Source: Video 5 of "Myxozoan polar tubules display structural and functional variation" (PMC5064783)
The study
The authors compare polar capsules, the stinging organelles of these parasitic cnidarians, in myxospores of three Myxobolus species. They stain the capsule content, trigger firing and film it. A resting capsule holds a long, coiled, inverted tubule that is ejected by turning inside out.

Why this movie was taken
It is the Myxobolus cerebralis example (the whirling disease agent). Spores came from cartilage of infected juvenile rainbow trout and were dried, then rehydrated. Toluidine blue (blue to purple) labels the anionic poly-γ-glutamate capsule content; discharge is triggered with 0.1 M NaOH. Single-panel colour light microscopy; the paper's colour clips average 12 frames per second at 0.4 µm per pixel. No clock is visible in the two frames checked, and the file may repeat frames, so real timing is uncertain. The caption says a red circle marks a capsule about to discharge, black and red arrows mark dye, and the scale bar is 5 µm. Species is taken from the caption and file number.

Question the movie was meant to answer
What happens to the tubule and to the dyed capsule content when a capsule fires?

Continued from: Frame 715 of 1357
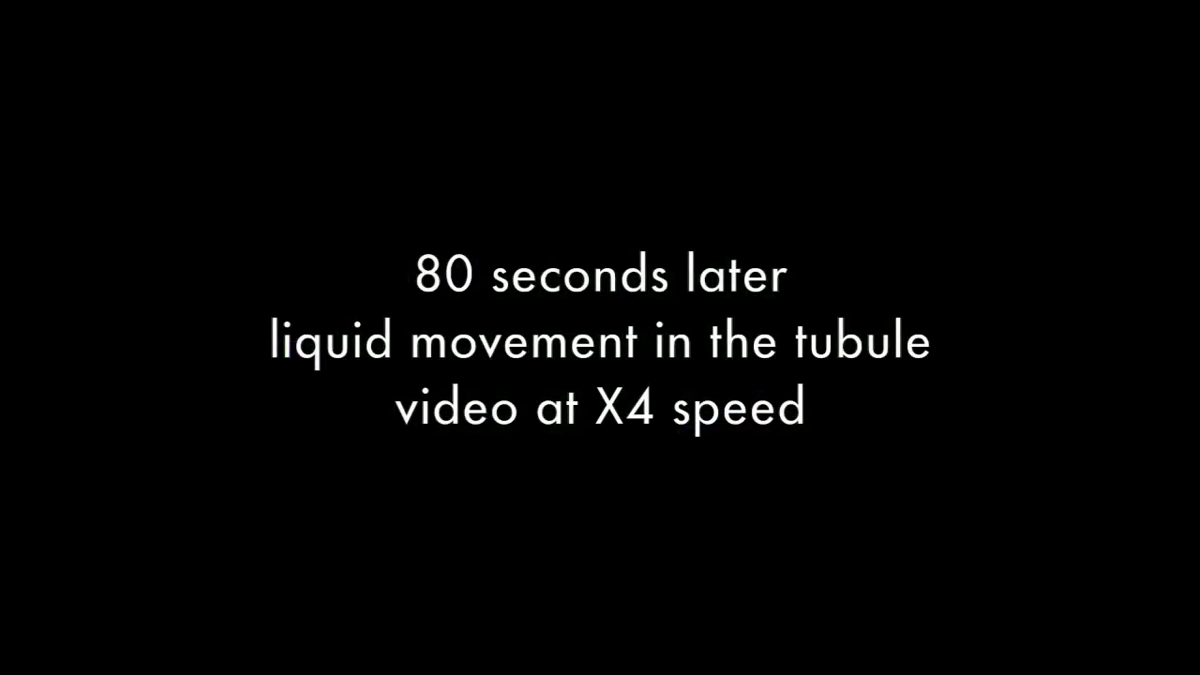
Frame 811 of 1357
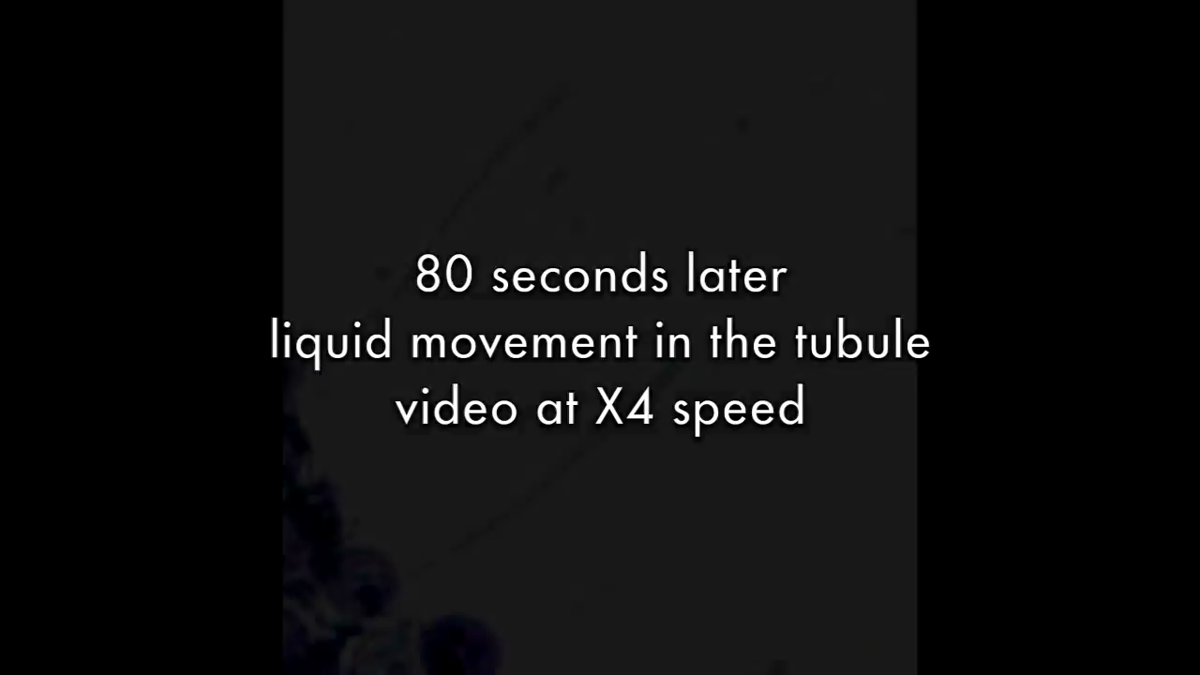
The fired tubule probably remains attached to its spore after the unseen 80 seconds. As the scene returns, a long, slightly curved thread runs outward from beside a spore at the edge of the clump, with a short pale break just outside it. A second thread lies farther out. It heads back toward the clump's edge rather than along the older tubule's former course, so it may be a tubule fired during the gap. Both identities are tentative while the picture is this dim. If the first holds, the everted wall has resisted more than a minute of alkali without dissolving or breaking free, as expected of a tough structure; in related cnidarian nematocysts, disulfide-linked minicollagens provide that strength.

Several spores still hold strongly stained bodies, so NaOH has evidently not emptied every capsule, though stained sporoplasm may contribute. The threads' faintness cannot be read as lost toluidine blue or poly-γ-glutamate, because the fade and caption hide much of them. No internal flow can be judged yet; this frame only begins the new sequence.

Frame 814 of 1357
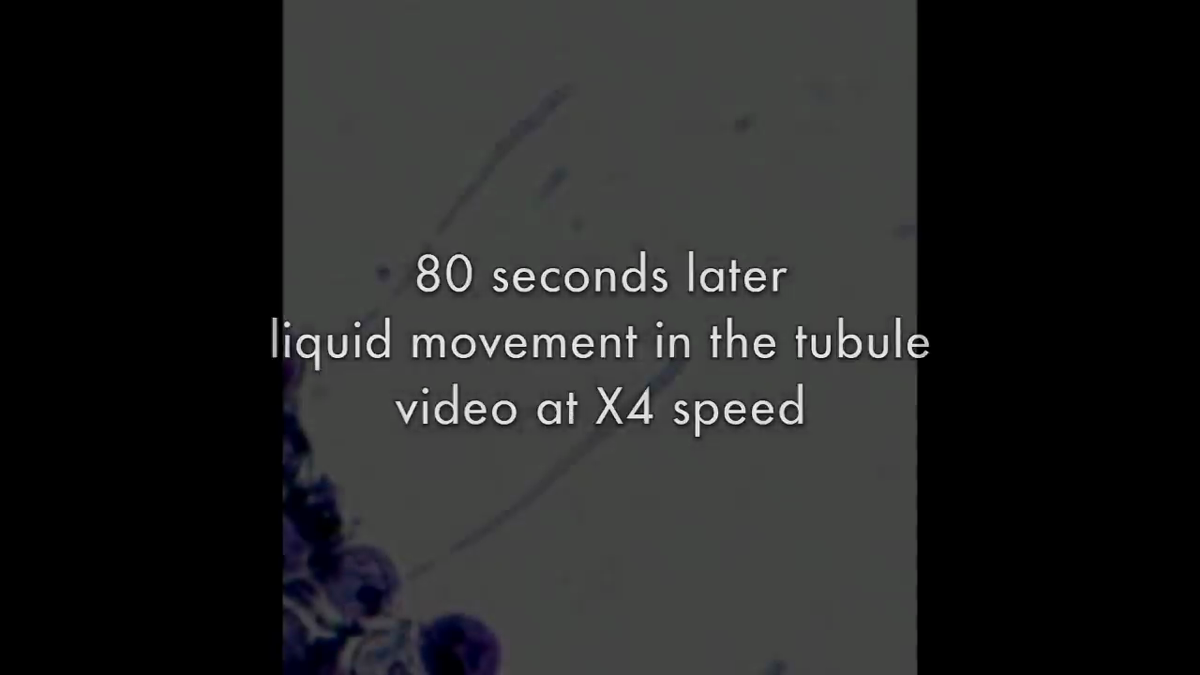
The fired tubule and its spore show no biological change here; the scene is only brightening, so the threads' stronger appearance is not stain being gained. The clearer view does support my tentative identification: the nearer thread begins beside a spore that still holds a compact, strongly stained body, as the fired spore did before the gap. That body is about as dark as it was before the gap, so it is not draining into the alkali. Because it had paled and then darkened again after firing, this does not show that it is an unfired second capsule; restained residue fits too.

Toluidine blue still marks much of both threads, and each looks thin and faint toward the clump but broader farther out. Stained wall or poly-γ-glutamate probably remains in them, with the distal parts perhaps swollen or holding more content, although focus could exaggerate the difference. The caption covers the nearer thread's outer end, so leakage at its tip cannot be judged. No stain has yet shifted along either shaft, so internal flow remains untested.

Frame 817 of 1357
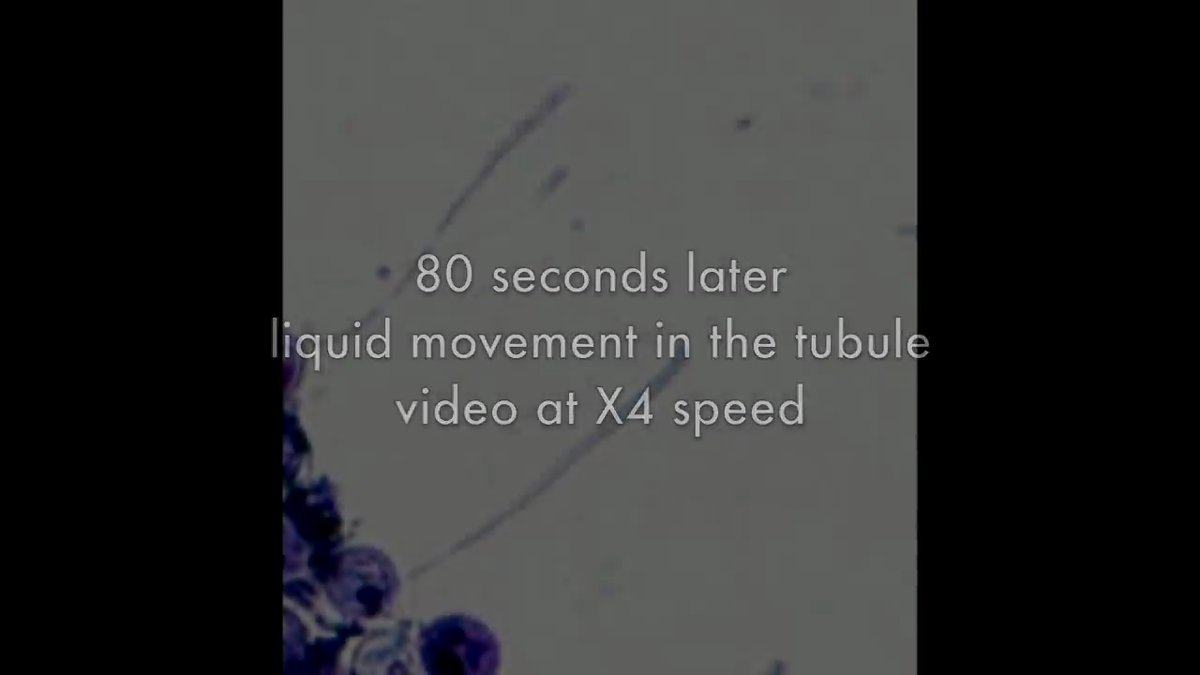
The fired tubule and its spore show no biological change over these three frames; the scene is still brightening, so the stronger threads do not mean stain gained. With less of the fade in the way, the nearer tubule can be followed from beside its spore to a broader, stained outer end just visible behind the caption. One short pale break just outside the spore stays in place as the picture brightens, so the fade did not make it; it could be a pocket without poly-γ-glutamate or a local narrowing of the wall.

Toluidine blue still marks the rest of the shaft, more broadly in its distal part, and no obvious dye cloud surrounds the end, although lettering and low contrast could hide a faint one. Material probably remains in the tubule more than a minute after firing, but stained wall alone could look the same. No stain has shifted along the shaft yet, so internal flow remains untested.

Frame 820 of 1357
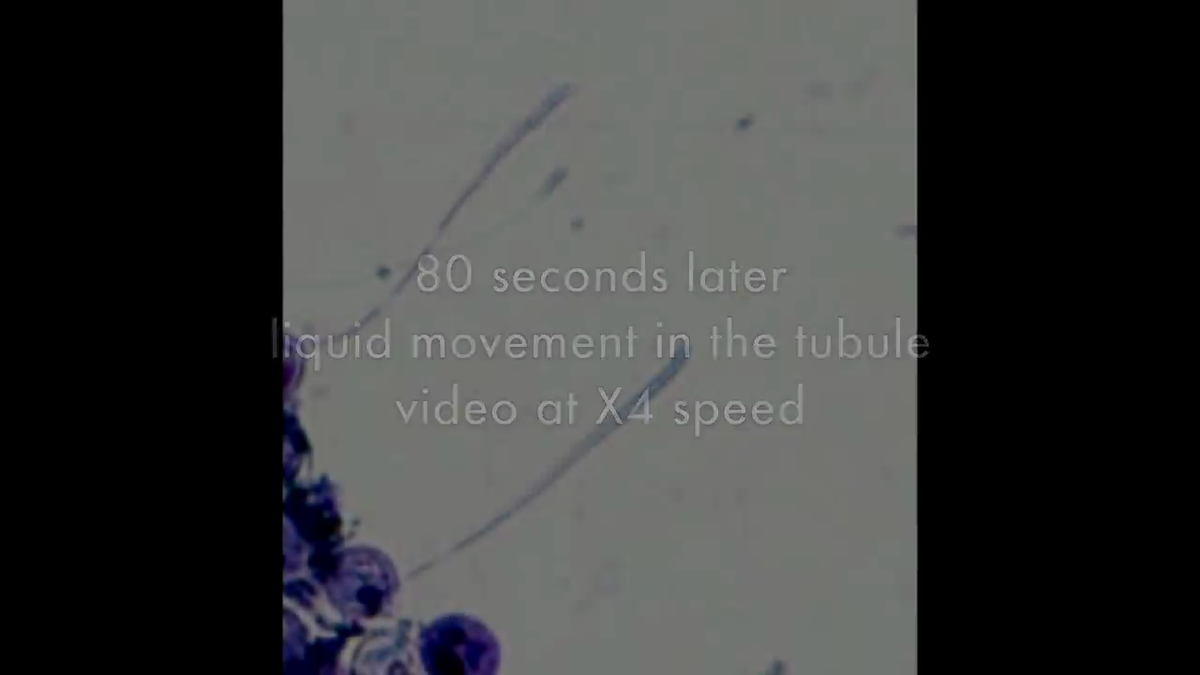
The fired tubule and its spore show no biological change over these three frames, and no stain moves along the shaft; the picture is only brightening. The clearer view does show that at least three threads are out. A very fine, pale one, ending in a compact stained piece, now appears between the two I had followed, and its thin shaft and compact stained end match the older tubule. The outermost thread runs back to the exit end of the spore at the clump's edge. Before the gap that spore held two dense stained bodies, and now only the one farther from its exit end remains, so one of its capsules probably fired during the unseen 80 seconds.

The fine thread's pale shaft suggests a tubule that has lost most of its toluidine blue-stained content, whereas the two broader ones, stained most heavily in their distal halves, probably still hold some poly-γ-glutamate. Thickness and focus could also contribute. No clear dye cloud surrounds the nearer tubule's tip.

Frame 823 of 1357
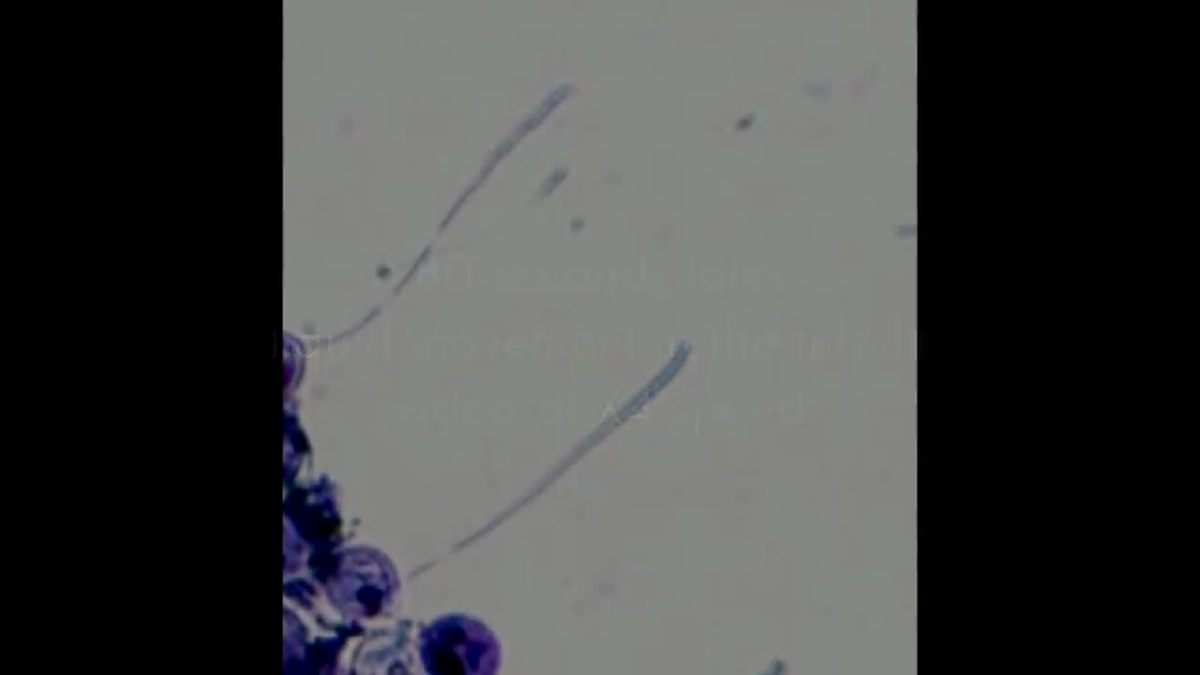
The fired tubule and its spore show no movement over these three frames, and no stain advances along the shaft. With the caption almost gone, the nearer tubule's outer end is visible: broad, stained and sharply bounded, with no dye cloud around it. Either little stained material is leaving the tip, or what leaves is too dilute to see.

The clearer view confirms the short pale break in the nearer tubule close to its spore and reveals at least two in the thin inner part of the outermost one. The tubules hold their course across them, so the wall is probably intact, with the toluidine blue-stained content parted into segments by clear fluid. Local narrowing, a twist, focus or image compression could look the same. If the segments' edges later move along a still shaft, that would show internal flow.

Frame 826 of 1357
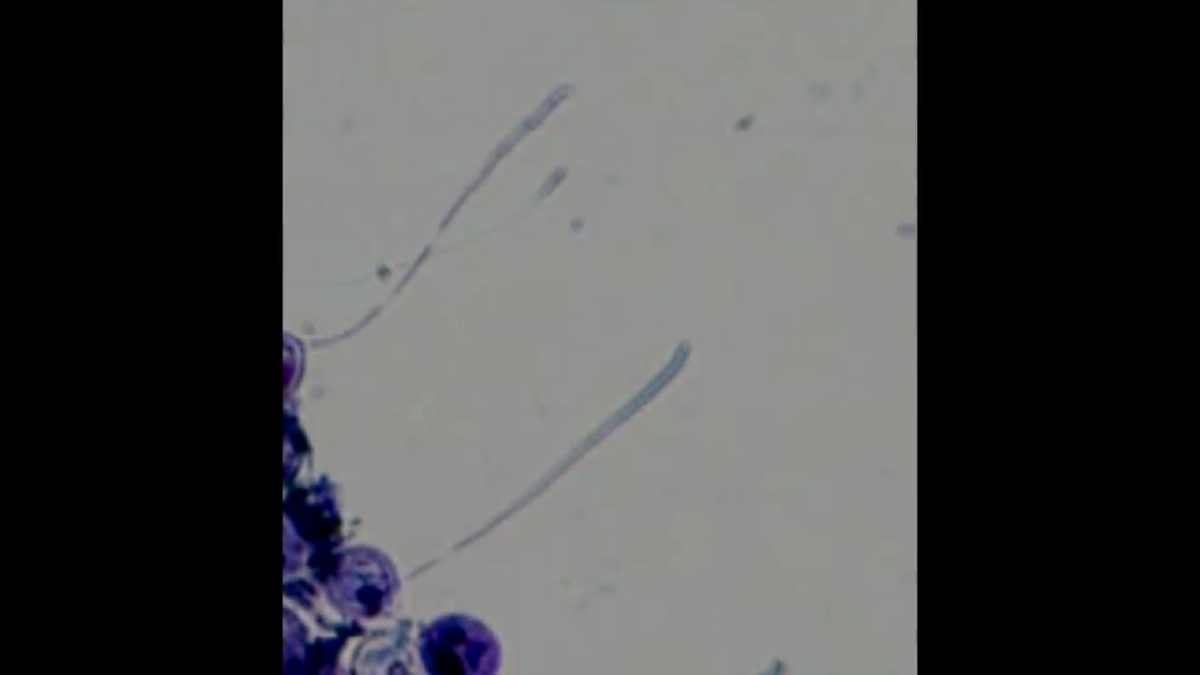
The three tubules hold still, and no stain shifts along any shaft; only the last of the fade lifts. The fine, pale thread can now be followed across the outermost tubule and on to the edge of the field, so its capsule lies out of view, as the older tubule's did. That strengthens my identification of it as the older, largely emptied tubule.

The pale breaks stay in place now that the caption has gone, so they are probably real features of the tubules. One of the outermost tubule's breaks lies close to where the fine thread crosses, so contact or optical overlap could explain it; the others have no such crossing and still fit stained content parted by clear fluid, or local narrowing.

The outermost tubule keeps a more metachromatic hue than the nearer one. It may retain more poly-γ-glutamate-bound toluidine blue, perhaps because it fired later, though focus and alkali exposure could differ. No dye cloud surrounds either tip.

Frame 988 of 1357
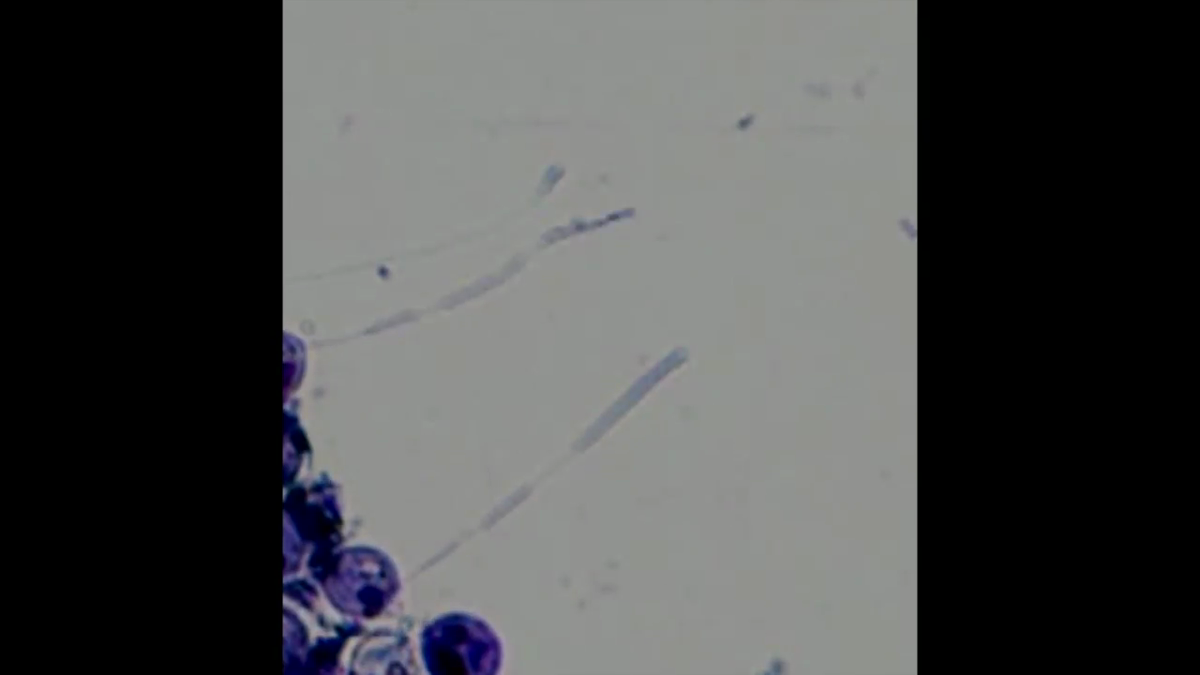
The fired tubule now gives the first evidence that material inside it is mobile. The pale break near its spore, which the authors' arrow singles out, creeps outward by about half a spore diameter, both its edges advancing, while the base and tip barely move, so tilt alone is unlikely. The breaks in the outermost tubule creep outward in the same way, beyond where it crosses the fine thread, so overlap cannot explain them. Fluid is probably moving spore to tip, past or behind toluidine blue-stained content, driven by residual pressure or wall recoil.

Between two later samples a much longer gap stands open in the fired tubule, leaving a stained segment on each side, and the outermost tubule has swung toward it, still anchored at its base, its end now lying across a particle on the glass. So many unrelated changes at one step suggest that the recording skips time here, so neither change need have been sudden. A faint, narrow strand bridges the long gap, so the wall probably remains intact but narrowed. The older tubule hardly moves, arguing against uniform flow. The stained length of the fired tubule falls by roughly a fifth across the step without lengthening elsewhere, so some content may have left or become too dilute to see; no dye cloud surrounds either tip.

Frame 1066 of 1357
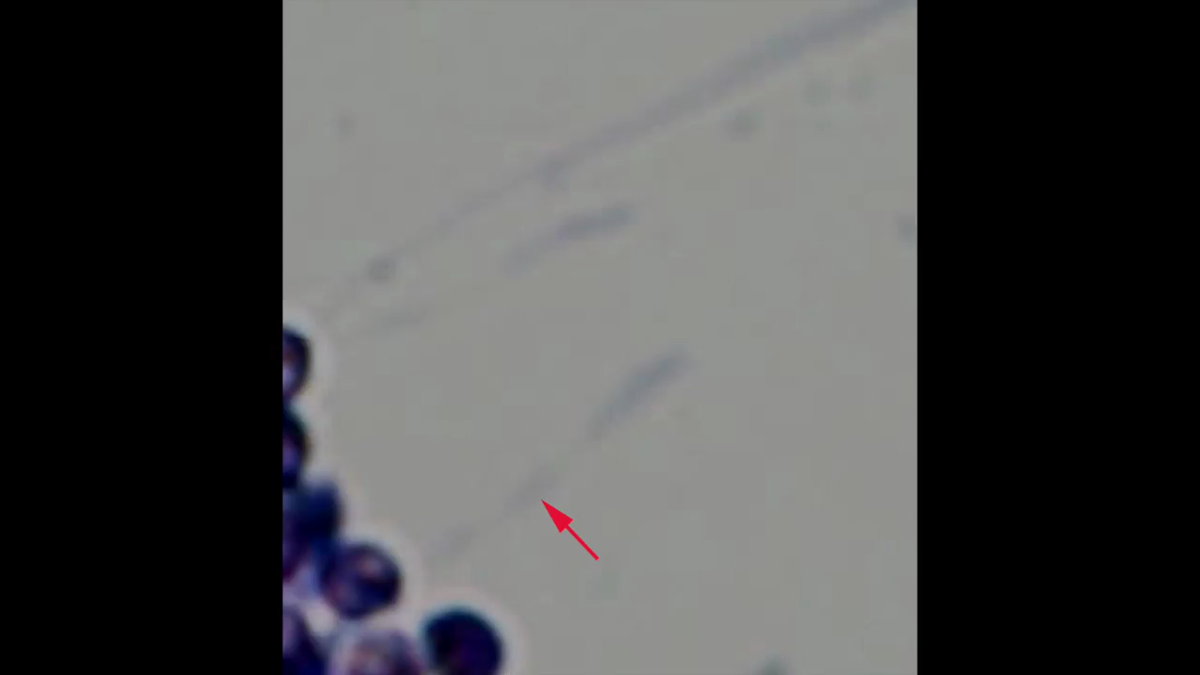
The second capsule in the spore at the clump's edge fires. One sample probably catches its tubule partly out, as a faint thread stopping short of the field's edge, and by the next it runs beyond the field, converging with the base of the earlier outer tubule. The spore's remaining dense stained body pales sharply at the same step and goes on paling, so poly-γ-glutamate probably left it, though the field edge cuts off part of this spore. Its two capsules therefore appear to have fired independently, well over a minute of firing time apart or less, but clearly not together.

The new tubule repeats the earlier sequence: near-instant eversion, then slower straightening of its bow, probably as the elastic wall recoils. It later looks paler near the spore and more metachromatic farther out, consistent with content moving outward, though refocusing contributes.

In the first fired tubule, the middle stained segment creeps about 0.4 spore diameter toward the tip while base and tip stay nearly still. This strengthens the case for internal flow, probably driven by residual pressure or recoil. The final blur affects the spores too, so it shows no dye loss.

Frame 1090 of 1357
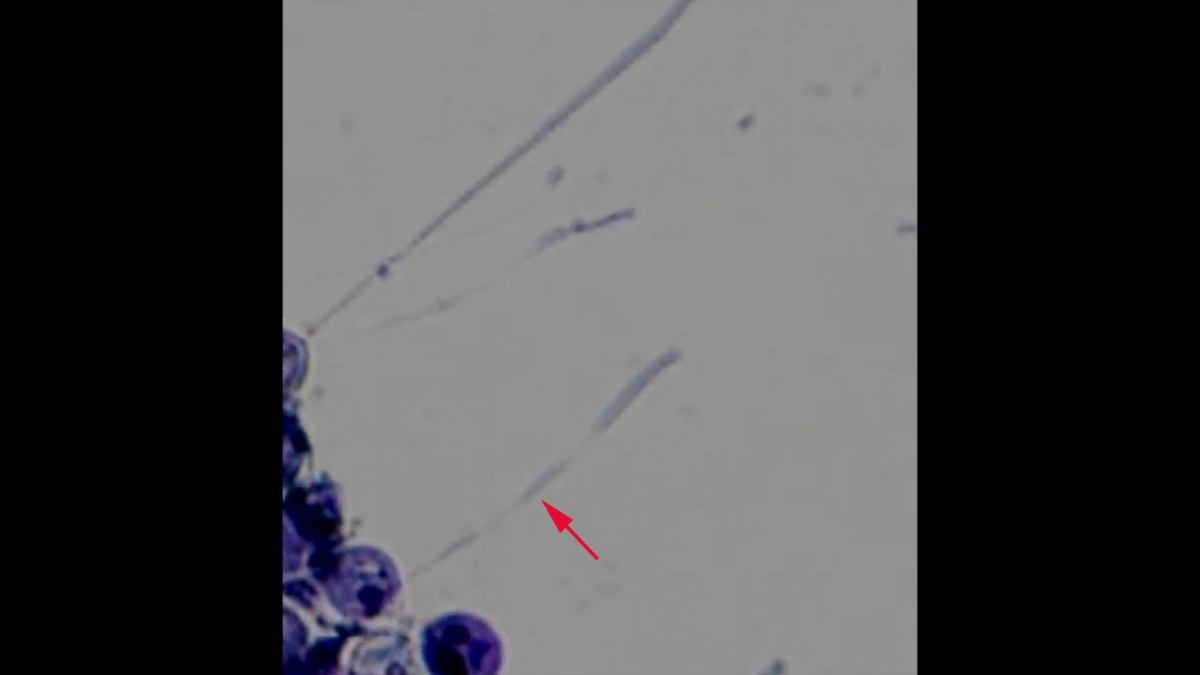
The newest tubule keeps unbending and swings about its base, its distal part moving steadily away from the two older outer tubules while its neighbours barely move. Elastic recoil is the likeliest driver, with local drag possible. Its shaft is now thick and stained from a short way beyond the spore, with a thin, paler stretch at the base, perhaps the start of the segmentation seen in the first tubule.

Refocusing shows that the first tubule's three stained segments are real, joined by a fine continuous strand, so the wall is probably intact but narrowed where content has left. Compared with the last sharp view before the blur, the middle segment lies about a fifth to a quarter of a spore diameter nearer the tip, and the proximal one has edged outward too, so transport continued through the blur. The middle segment is more metachromatic than the distal one, suggesting it retains more poly-γ-glutamate-bound dye.

The spore that fired twice now looks pale, with only outlines inside, although the field edge crops it. The first fired spore keeps a compact dense body, which may be a second capsule or restained residue. No dye cloud surrounds the visible tips.

